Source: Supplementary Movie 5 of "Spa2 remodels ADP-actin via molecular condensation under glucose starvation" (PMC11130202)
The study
The authors cut the energy supply of living budding yeast (Saccharomyces cerevisiae), by removing glucose or adding the glucose analogue 2-deoxyglucose (2-DG), and test which actin-binding proteins act on the actin cables. Actin cables are thin bundles of actin filaments. Spa2 is a scaffold protein of the polarisome, a complex at the bud tip.

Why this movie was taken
It follows Spa2 and actin cables together in the same cells during 2-DG treatment; a companion movie uses glucose removal. Green is Spa2-GFP; red is Abp140-Tomato, which marks actin cables. The methods give the drug treatment as 20 mM 2-DG plus 10 µM antimycin A, and the imaging as spinning-disc confocal with structured illumination. There is one panel of 5 frames; the printed clock runs from 00:00 to 05:20 (apparently min:s). Scale bar 2 µm. Whether frames are projections is not stated for this movie.

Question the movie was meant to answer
Where is Spa2 relative to the actin cables over about 5 min of 2-DG treatment, and does either signal change?

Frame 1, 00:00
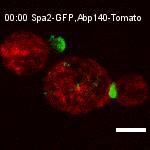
These budding yeast cells build actin cables that run from the bud into the mother and serve as tracks for myosin V, which carries secretory vesicles to the growth site. From other work, Spa2 helps hold the formin Bni1 and its partners in the polarisome at the bud tip; Bni1 assembles cables from the bud, and a second formin, Bnr1, assembles mother cables from the neck (PMC7900418). 2-DG is phosphorylated but poorly metabolised, so it drains ATP and blocks glycolysis, while antimycin A stops respiration. The experiment asks whether Spa2 stays at its polarised sites or associates with cables as energy falls.

At clock zero Spa2 is still polarised in both cells. In one, it forms a dense cap about 1 µm across on a small bud, as expected during tip growth. The other carries a larger bud, with Spa2 concentrated at the neck, probably because the polarisome has moved there ahead of cytokinesis. Abp140 is mostly spread through the cell bodies: the small-budded mother has one broad streak running roughly toward its bud, and the large-budded cell has only short streaks and spots, though heavy compression of this frame may hide thin cables. A few faint Spa2 specks lie in this mother, some near Abp140, but no Spa2 strand is visible. How long the drug had acted by this frame is not stated.

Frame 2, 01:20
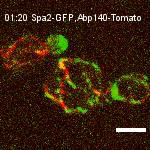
Both actin and Spa2 have reorganised within 80 s. Abp140, which filled the cell bodies almost evenly, is now gathered into a few discrete, curved strands with much less signal between them, so actin has probably coalesced into fewer, thicker cables. In the large-budded cell, Spa2 lies along these cables as well as at the neck. It follows the curved strands through the mother and beneath its cortex, overlapping them in some stretches and alternating with them in others, and more lines the bud periphery. Spa2-rich stretches with little Abp140 argue against simple bleed-through; they could mean patchy binding, or cables that moved between the two exposures. The small-budded mother shows cables running toward its bud, but only weak Spa2 on them, while Spa2 in the bud itself now spreads from the cap over most of the bud. The neck also stays dense, so the polarisome has not emptied.

Probably, falling ATP lets some Spa2 bind cable sides, perhaps because cable turnover and myosin transport slow, but the movie does not test this. The display contrast has changed since 00:00 and the cap and neck now reach its ceiling, which could exaggerate their spread and expose weak Spa2. Rescaling alone would not turn an even Abp140 signal into strands.

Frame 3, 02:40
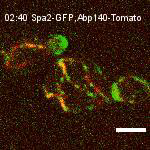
In the large-budded mother, Spa2 now coincides more closely with the surviving actin strands. The two strands at the end away from the bud had alternating Spa2 and Abp140 stretches; both markers now rise and fall together along much of their length. One strand keeps its route and the other looks kinked, so cables still shift. In unstressed cells, cables extend and turn over at about 0.3-0.7 µm/s (PMC7900418), fast enough to replace a strand this short within seconds. A route lasting 80 s therefore fits slowed turnover, though new filaments could have replaced old ones along it. Elsewhere, Spa2 that lined the cortex has broken into patches, some without clear Abp140, so its redistribution is not simply steady coating of cables.

The small-budded mother shows fewer cables, and the one leading toward its bud now overlaps Spa2 more. Its bud retains a strong cap, now more crescent-shaped, and the other cell's neck stays Spa2-rich, so the polarisome sites persist. Probably ATP loss favours Spa2 binding to the remaining cables, but focus drift or bleaching could also explain the thinner, patchier signals.

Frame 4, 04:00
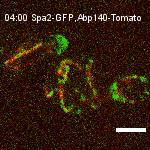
Spa2 now decorates a cable in the small-budded mother along its whole visible length. This cable, about 3 µm long and straight, points toward the bud, and Spa2 and Abp140 overlap along it with uneven intensity. Spa2 so far from the bud tip fits binding along cable sides better than retention only at formin sites. The cable's route differs from the one at 02:40, so it may have swung, assembled anew or come into focus.

In the large-budded mother, the strands have also rearranged: one end now bends into a hook, and a patchy strand about 2.5 µm long carrying both markers crosses the neck-facing half. Cables are therefore not frozen, and Spa2 and Abp140 match less closely along them than at 02:40, alternating again on several stretches.

The bud cap has lost much of its flanking crescent and the neck band looks more ragged, but both remain Spa2-rich. Their Spa2 signal is about a quarter lower than at 02:40, while the total in the two mothers is nearly unchanged. Spa2 leaving these sites for the cables is possible, but no matching gain in the mothers shows it; bleaching or focus could also explain the loss.

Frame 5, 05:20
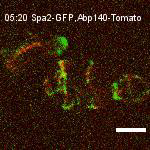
Spa2 remains on actin cables after more than five minutes, but its coverage is still changing. In the large-budded mother, the hook at the end away from the bud has gone. In its place, a nearly straight strand about 2 µm long carries both markers in one half and mostly Spa2 in the other, with a Spa2-rich side strand. The cable may have straightened, been replaced or left focus. The strand facing the neck is now reduced to short pieces.

In the small-budded mother, the cable is now bowed. Spa2 still runs along it but at about half its 04:00 signal, a larger fall than Abp140 shows there. Nearer the bud the two markers line up and Abp140 dominates; farther back Spa2 lies about 0.2 µm toward the convex side. Because that offset affects only part of the cable, it may reflect local cable movement between exposures or a separate Spa2-bearing filament; it is not a shift of the whole image.

The bud cap is more compact, with a separate Spa2 patch beside it, and the neck band is thinner but still dense. Both markers have dimmed by roughly 40-45% since 01:20, so bleaching or focus loss may account for much of this shrinkage. Spa2 thus occupies both polarisome sites and cables. Low ATP probably promotes this binding, but without an untreated control the movie cannot show that, or that Spa2 stabilises cables.

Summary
Budding yeast use formins at the bud tip and neck to assemble actin cables that guide myosin V cargo, and Spa2 helps organise the polarisome. 2-DG plus antimycin A should lower ATP, which normally sustains filament turnover and transport. At 00:00, Spa2 is concentrated in the small bud and at the large-budded cell's neck, with only a few specks in that mother, and Abp140 is mostly spread through the cell bodies. By 01:20, Abp140 has gathered into a few discrete strands, Spa2 appears along cables and cortex in the large-budded mother, and it covers most of the small bud. Overlap on the large-budded mother's main strands is closer at 02:40, then patchier as they rearrange. In the small-budded mother, Spa2 is weak on cables at 01:20, overlaps one cable at 02:40, decorates a straight cable about 3 µm long at 04:00, and is fainter and partly offset along a bowed cable at 05:20. Polarisome sites stay Spa2-rich but shrink after 01:20. Probably, energy loss favours Spa2 binding to cables, though how ATP controls this is not shown.

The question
The movie answers this partly. Spa2 is mostly separate from actin at 00:00, then overlaps or alternates with cables from 01:20 onward while remaining at the bud cap and neck. The clearest examples are the large-budded mother's strands at 02:40 and the small-budded mother's cable at 04:00. Both signals change: actin coalesces into strands that later become fewer and change route, and Spa2 spreads beyond polarised sites. Amounts cannot be compared between 00:00 and 01:20, because the contrast changes and the cap and neck saturate. After that both markers dim by roughly 40-45%, which bleaching or focus could explain. The companion glucose-removal movie shows similar actin strands, some carrying Spa2, by 01:20. In the paper's 2-DG movie of Spa2 fragments, the 1-535 fragment tagged with GFP marks bright strands within 1 min, whereas the 1-281 and 281-535 fragments do not. With two cells and no untreated control, this movie does not show that 2-DG causes the association or that Spa2 stabilises cables.

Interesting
First, Spa2 occupies the large-budded mother's cables by 01:20 but clearly decorates a long cable in the small-budded mother only at 04:00, although Abp140 marks cables in both by 01:20. A dense bud-tip polarisome might retain Spa2, or ATP may fall at different rates. Confidence is low with two cells; many staged cells carrying an ATP sensor would test this.

Second, Spa2 often alternates with Abp140 and marks some cortical stretches of the large-budded mother with little Abp140 (01:20–05:20), while the large bud's periphery carries faint Abp140 too. Spa2 might compete with Abp140, mark filaments Abp140 reports poorly, or bind the cortex without actin. The pattern is fairly clear, its cause uncertain. Simultaneous two-camera imaging, a second live actin marker, and latrunculin A could separate these from motion between exposures; phalloidin after fixation would mislead, because formaldehyde destroys cables in glucose-starved cells (PMC5349148).

Third, strands change shape late: one cable goes from straight to bowed, and a hook gives way to a straight strand (04:00–05:20). Residual motor forces or new assembly could explain this, as could focus drift. Confidence is moderate for the change and low for the cause; faster volumetric imaging with myosin inactivation would help.

